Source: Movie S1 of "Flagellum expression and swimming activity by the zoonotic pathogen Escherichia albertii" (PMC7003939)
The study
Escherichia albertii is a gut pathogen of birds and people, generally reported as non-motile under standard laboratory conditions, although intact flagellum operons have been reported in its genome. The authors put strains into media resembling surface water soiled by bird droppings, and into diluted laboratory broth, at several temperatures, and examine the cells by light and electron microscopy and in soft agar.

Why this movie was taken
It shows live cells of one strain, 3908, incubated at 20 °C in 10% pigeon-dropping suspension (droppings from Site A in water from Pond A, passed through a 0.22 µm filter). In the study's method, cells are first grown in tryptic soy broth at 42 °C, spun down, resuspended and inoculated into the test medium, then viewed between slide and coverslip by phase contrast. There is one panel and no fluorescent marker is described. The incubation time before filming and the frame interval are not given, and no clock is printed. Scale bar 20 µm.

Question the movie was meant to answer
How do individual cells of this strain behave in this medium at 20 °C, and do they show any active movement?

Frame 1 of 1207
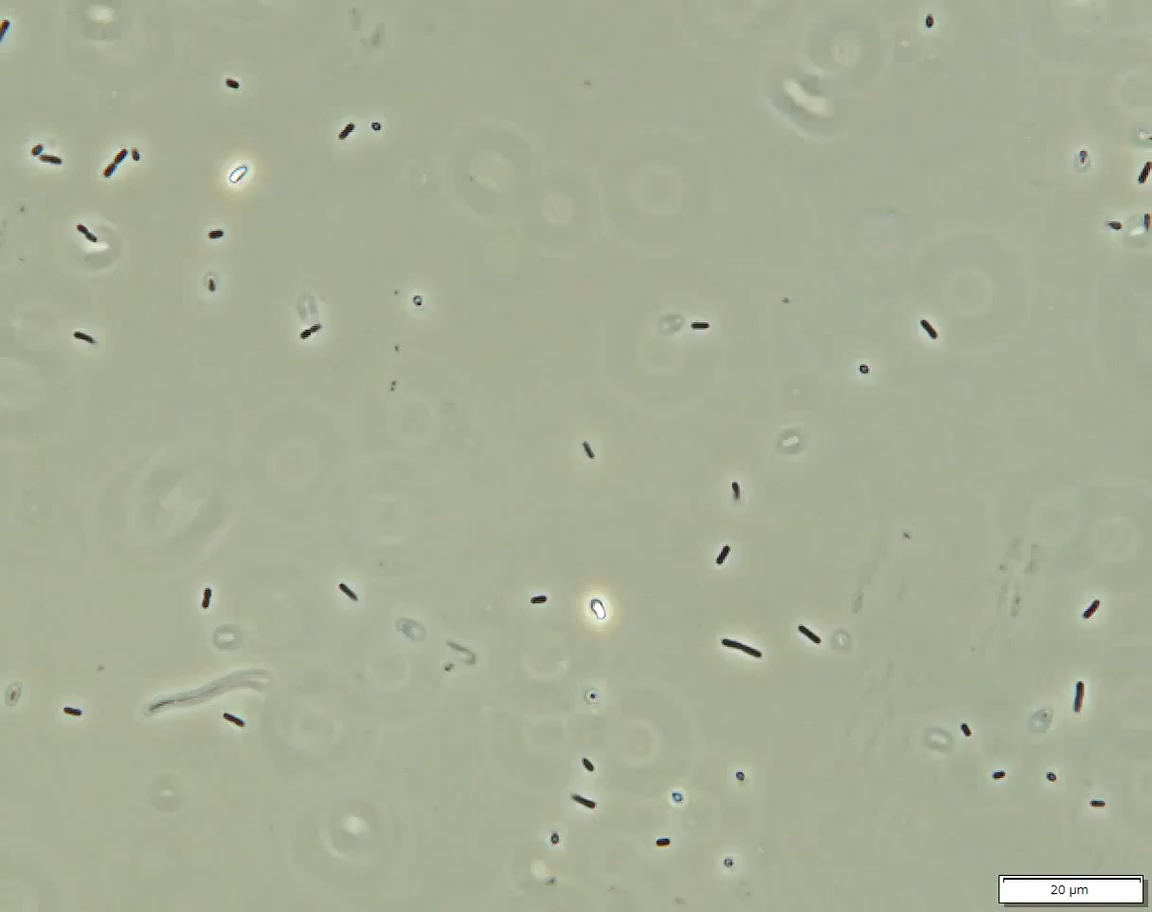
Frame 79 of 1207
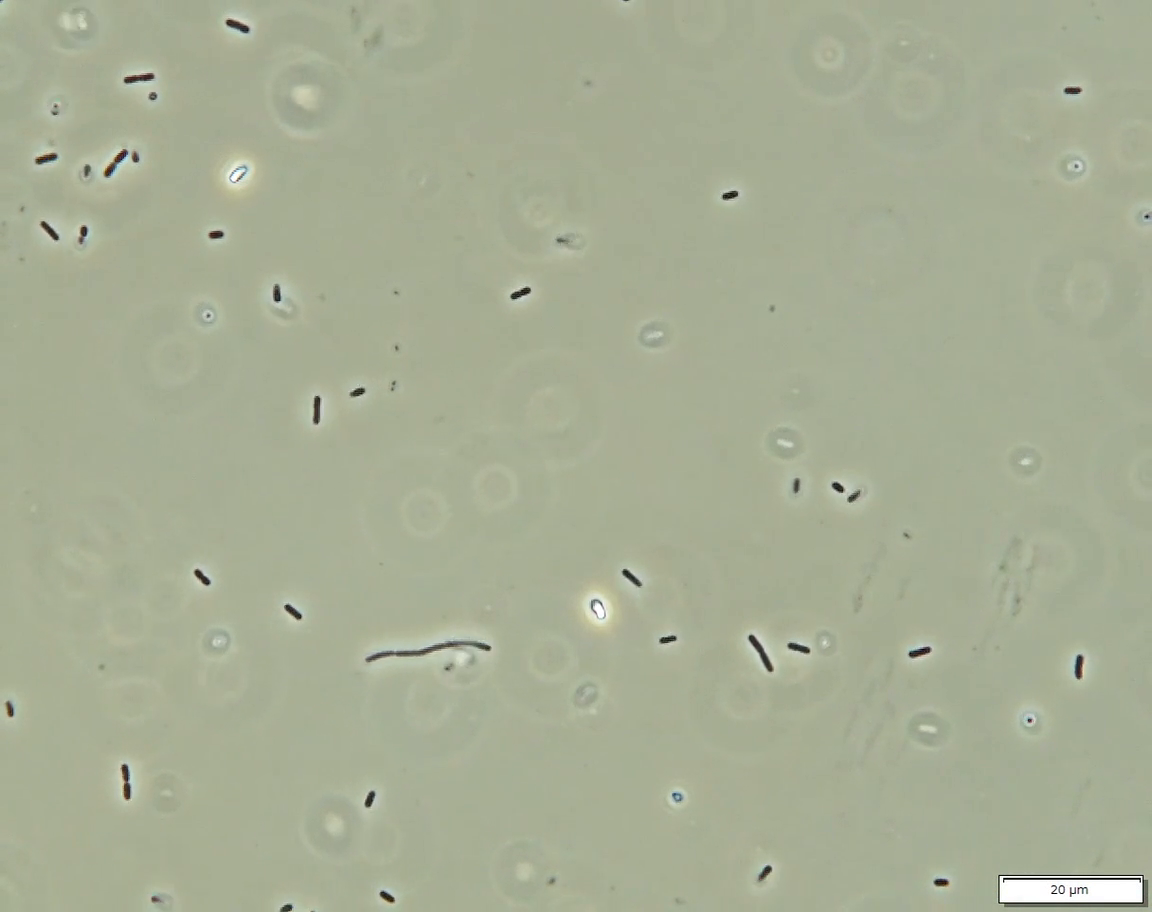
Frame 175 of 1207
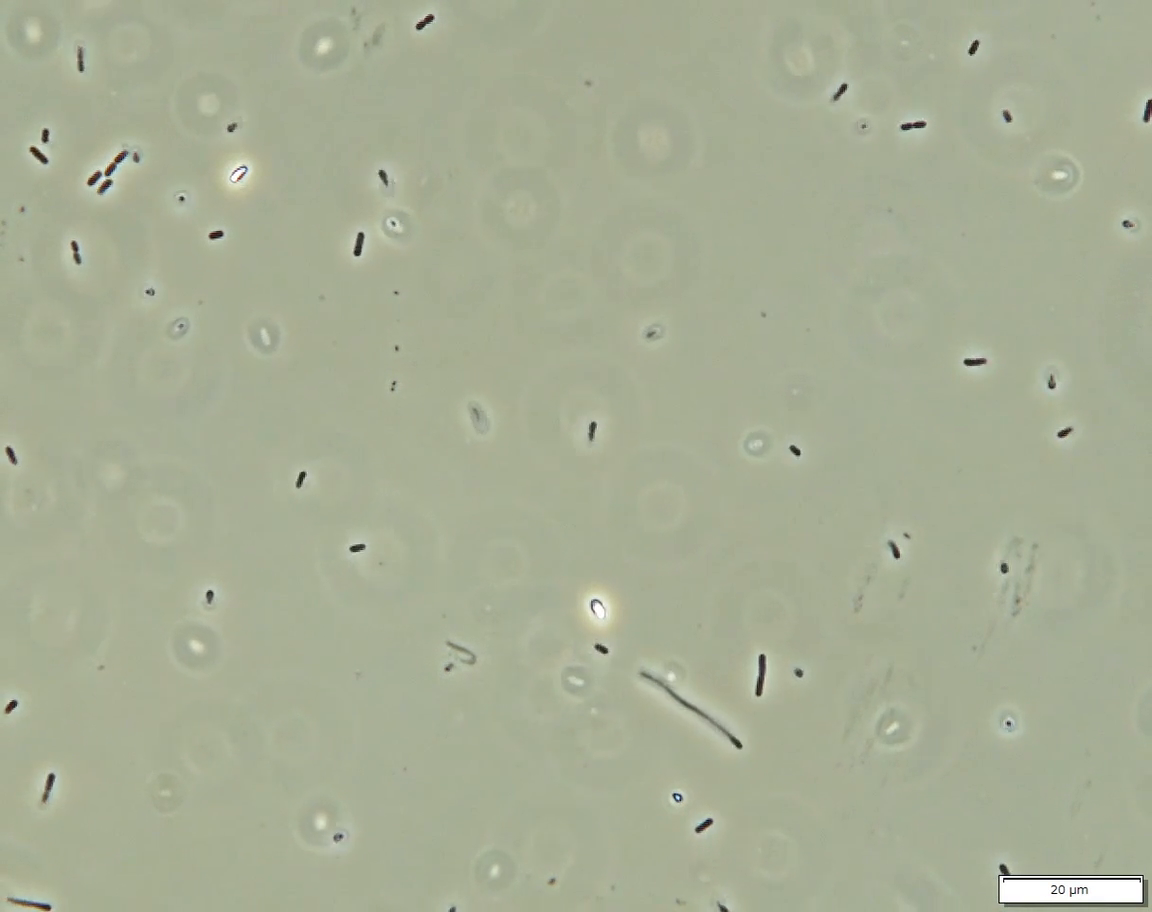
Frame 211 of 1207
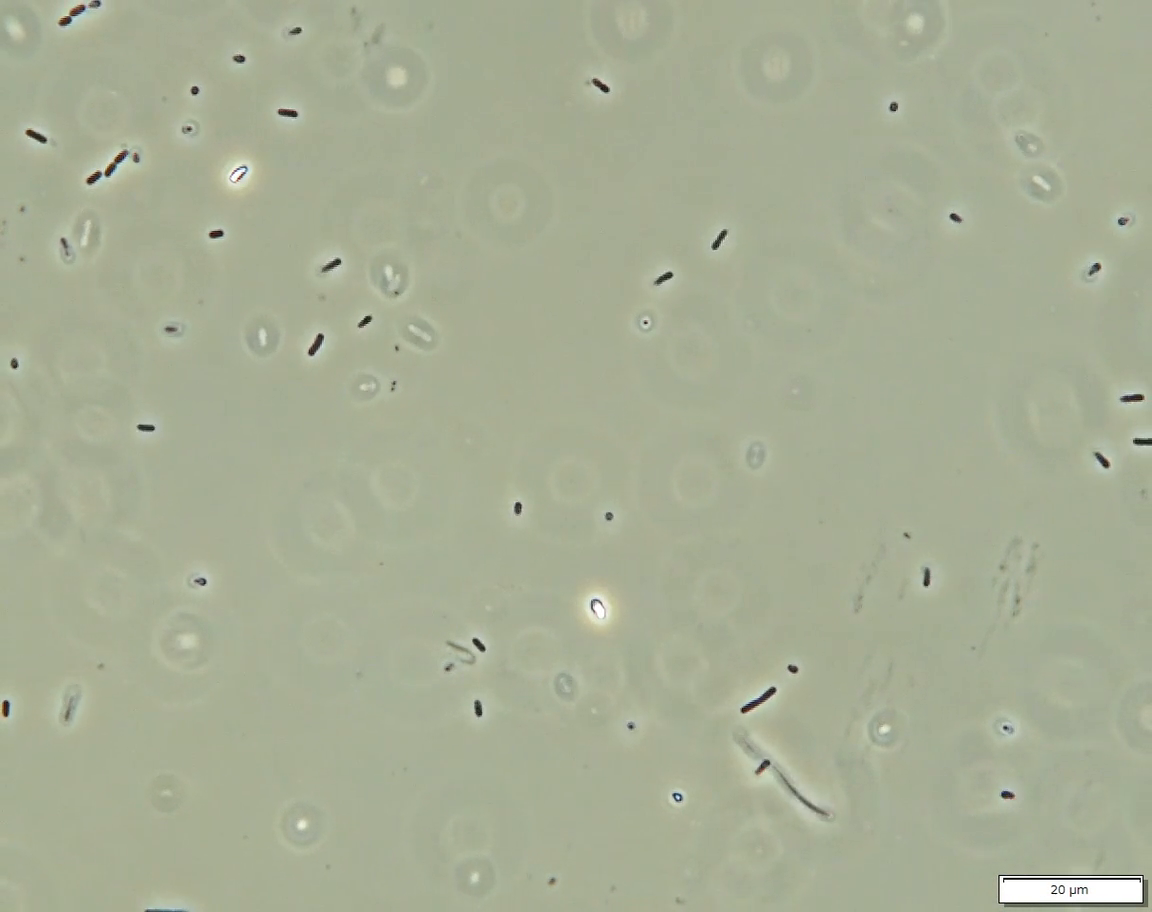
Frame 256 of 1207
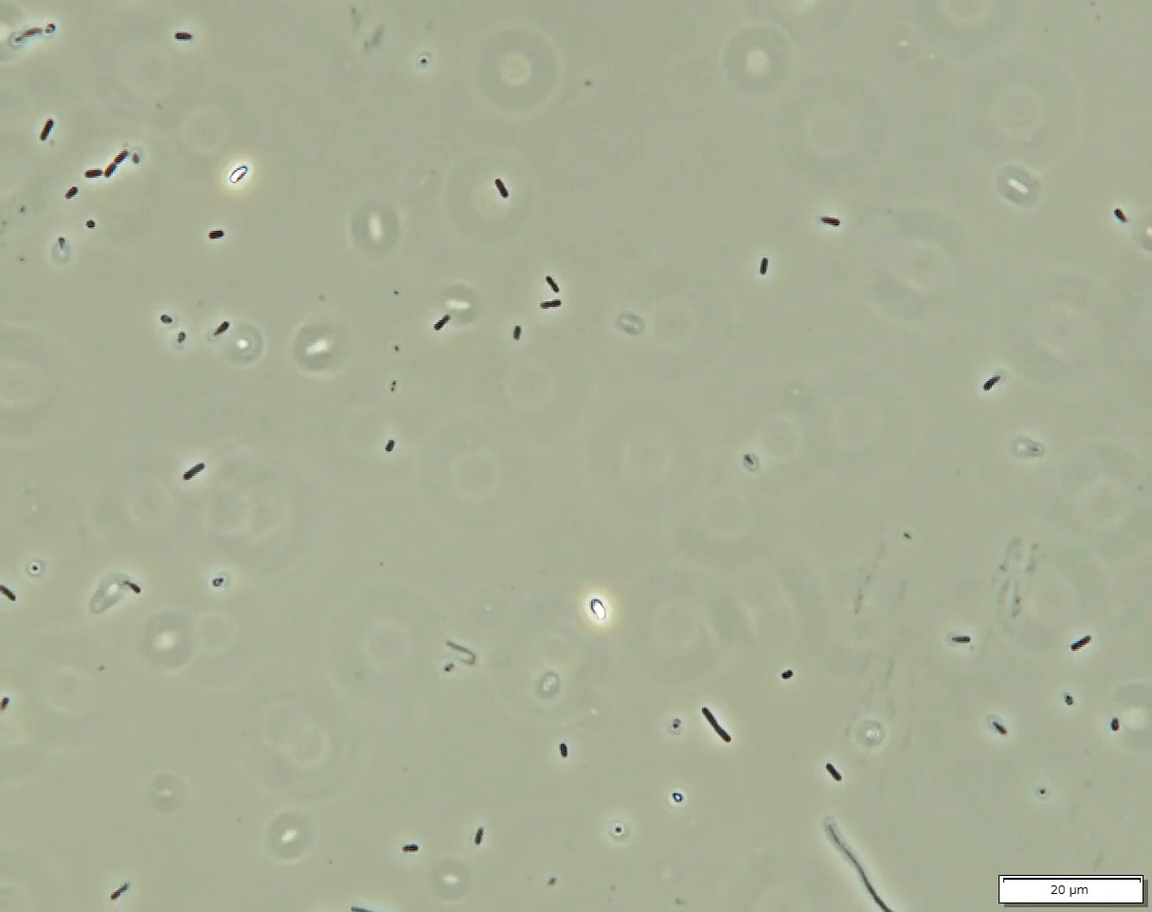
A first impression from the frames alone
A species usually called non-motile swims strongly in dropping filtrate at 20 °C. Seen: neighbouring rods run tens of µm on different headings, joined pairs travel as units, and held rods turn one way for many turns, while attached cells and specks stay put. Known: thermal motion cannot sustain such runs, and uniform flow cannot send neighbours in opposite directions. Inference: flagellar rotary motors drive it. The background describes the species as generally non-motile with intact flagellum operons, so the genes are probably expressed and functional here. This movie has no comparison medium or temperature, so it cannot show what switches motility on.

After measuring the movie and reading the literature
"Non-motile" gut bacterium swims, as the paper reports
Most of the sharply focused cells tracked in this one movie of a supposedly non-motile gut bacterium really do swim at 20 °C, but that is exactly what the source paper reports, with electron micrographs of flagella and a non-swimming comparison strain.

First, what could not be tested: there is no control movie, no frame clock, and no engineered flagellin or motor mutant in the source paper. The movie shows swimming; that flagellar motors cause it is inferred, strongly, from the paper's other data.

Pixels. Of 265 track segments, 219 ranged over more than 10 µm. Of 199 long ones among these, 198 moved ballistically; 27 held or short-range tracks did so far less, with exponents up to 1.55. Thermal motion cannot give this. Flow does not either: pairs within 8 µm were slightly anti-correlated, 255 of 739 pairs within 15 µm were strongly opposed, and rods pointed along their travel, weakly when slow and tightly when fast. Two attached objects stayed within 0.3-1.0 µm. The first reader's held rods are the weak part: three tracks turned 4.5 to 6.4 times in one sense, but one orbits over about 14 µm and another over nearly 5 µm, one looper turned the other way, and one attached rod showed no fixed sense.

Mechanism. Strain 3908 bears filaments in this medium at 20 °C but not in full broth at 35 °C, spreads in soft agar while flgG-defective 3604 does not, and all six non-motile strains, but none of the six motile ones, carry flagellar pseudogenes. The electron microscopy and the temperature and medium series that the reader asked for are Figs 1-3 and S2-S3. Motile and non-motile strains grow alike, and the medium is far less salty than broth.

Literature. The finding is the source paper's title. Independent groups agree: 27 of 59 strains in dilute medium, and a 2024 repeat with pond water and droppings.

What is left. The text I read does not describe trajectory shape. Here 137 of 199 tracks turned clockwise by more than 45°, 4 the other way and 58 neither. Sharp turns were rare, 16 in 8,543 cell-frames, and 9 of them were close to another object. That fits the reported loss of chemotaxis genes and clockwise circling of non-tumbling E. coli, but clashes with 'tumbling' here and run-and-tumble elsewhere. Against it: the detector misses about half of injected turns, gentler turns are commoner, 17 of 63 mid-field track ends are unexplained, and walls suppress tumbles. I put it slightly below even odds. A deciding test would track cells away from the wall with a real clock, beside wild-type and cheY-deleted E. coli.

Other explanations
Brownian motion: rejected (<1%); 198 of 199 moving tracks have exponent above 1.5 and step cosine is 0.95. Bulk or local flow as main cause: rejected (<2%); neighbours uncorrelated or opposed, mean vectors in 12 field blocks about 0.1-0.5 against speeds of 1.1-1.9 µm per distinct frame, and rods align with travel. A small local drift is not excluded. Stage drift: rejected; fixed objects range 0.3-1.0 µm. Gliding or pili: unlikely (<1%, inference); cells leave focus into fluid and filaments were imaged. Motile contaminant: about 1-2%, not tested in the movie; medium was 0.22 µm filtered and 3604 stays non-spreading in the same medium.

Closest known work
Nearest: PMC7003939 (opened, source): same claim, strain and movie; nothing of the assigned finding is left as new. PMC7048735 (opened in passages): 27 of 59 E. albertii strains swim at low osmolarity and low temperature, peritrichous flagella; other strains and medium, and describes run-and-tumble with almost straight segments. PMC11420993 (opened in passages): repeats the pond-water plus droppings test in soft agar at 30 °C, four extra strains motile; eight chemotaxis genes deleted in all strains examined. PMC4700944 (opened in passages): flagellar genes conserved, chemotaxis genes missing. PMC4438609 (opened in passages): near-wall clockwise circling of non-tumbling E. coli. PMC5082759 (opened in passages): near-surface E. coli mean run 1.94 s without shear. Left as unreported in what I read: clockwise circling and rare sharp turns in this movie.

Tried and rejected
First tracking run with a per-frame median background returned nothing; replaced by a global threshold. Advection, drift and diffusion tested and rejected. Fixed objects were the negative control; injected synthetic turns the positive control, and they showed the turn detector misses about half. An earlier statement that 194 of 219 tracks curve clockwise counted any sign, however small; the stricter count is 137 against 4, with 58 undecided. Speed per second and a motile fraction to compare with Fig. 1 were not attempted: no clock, and only dark in-focus objects are tracked.

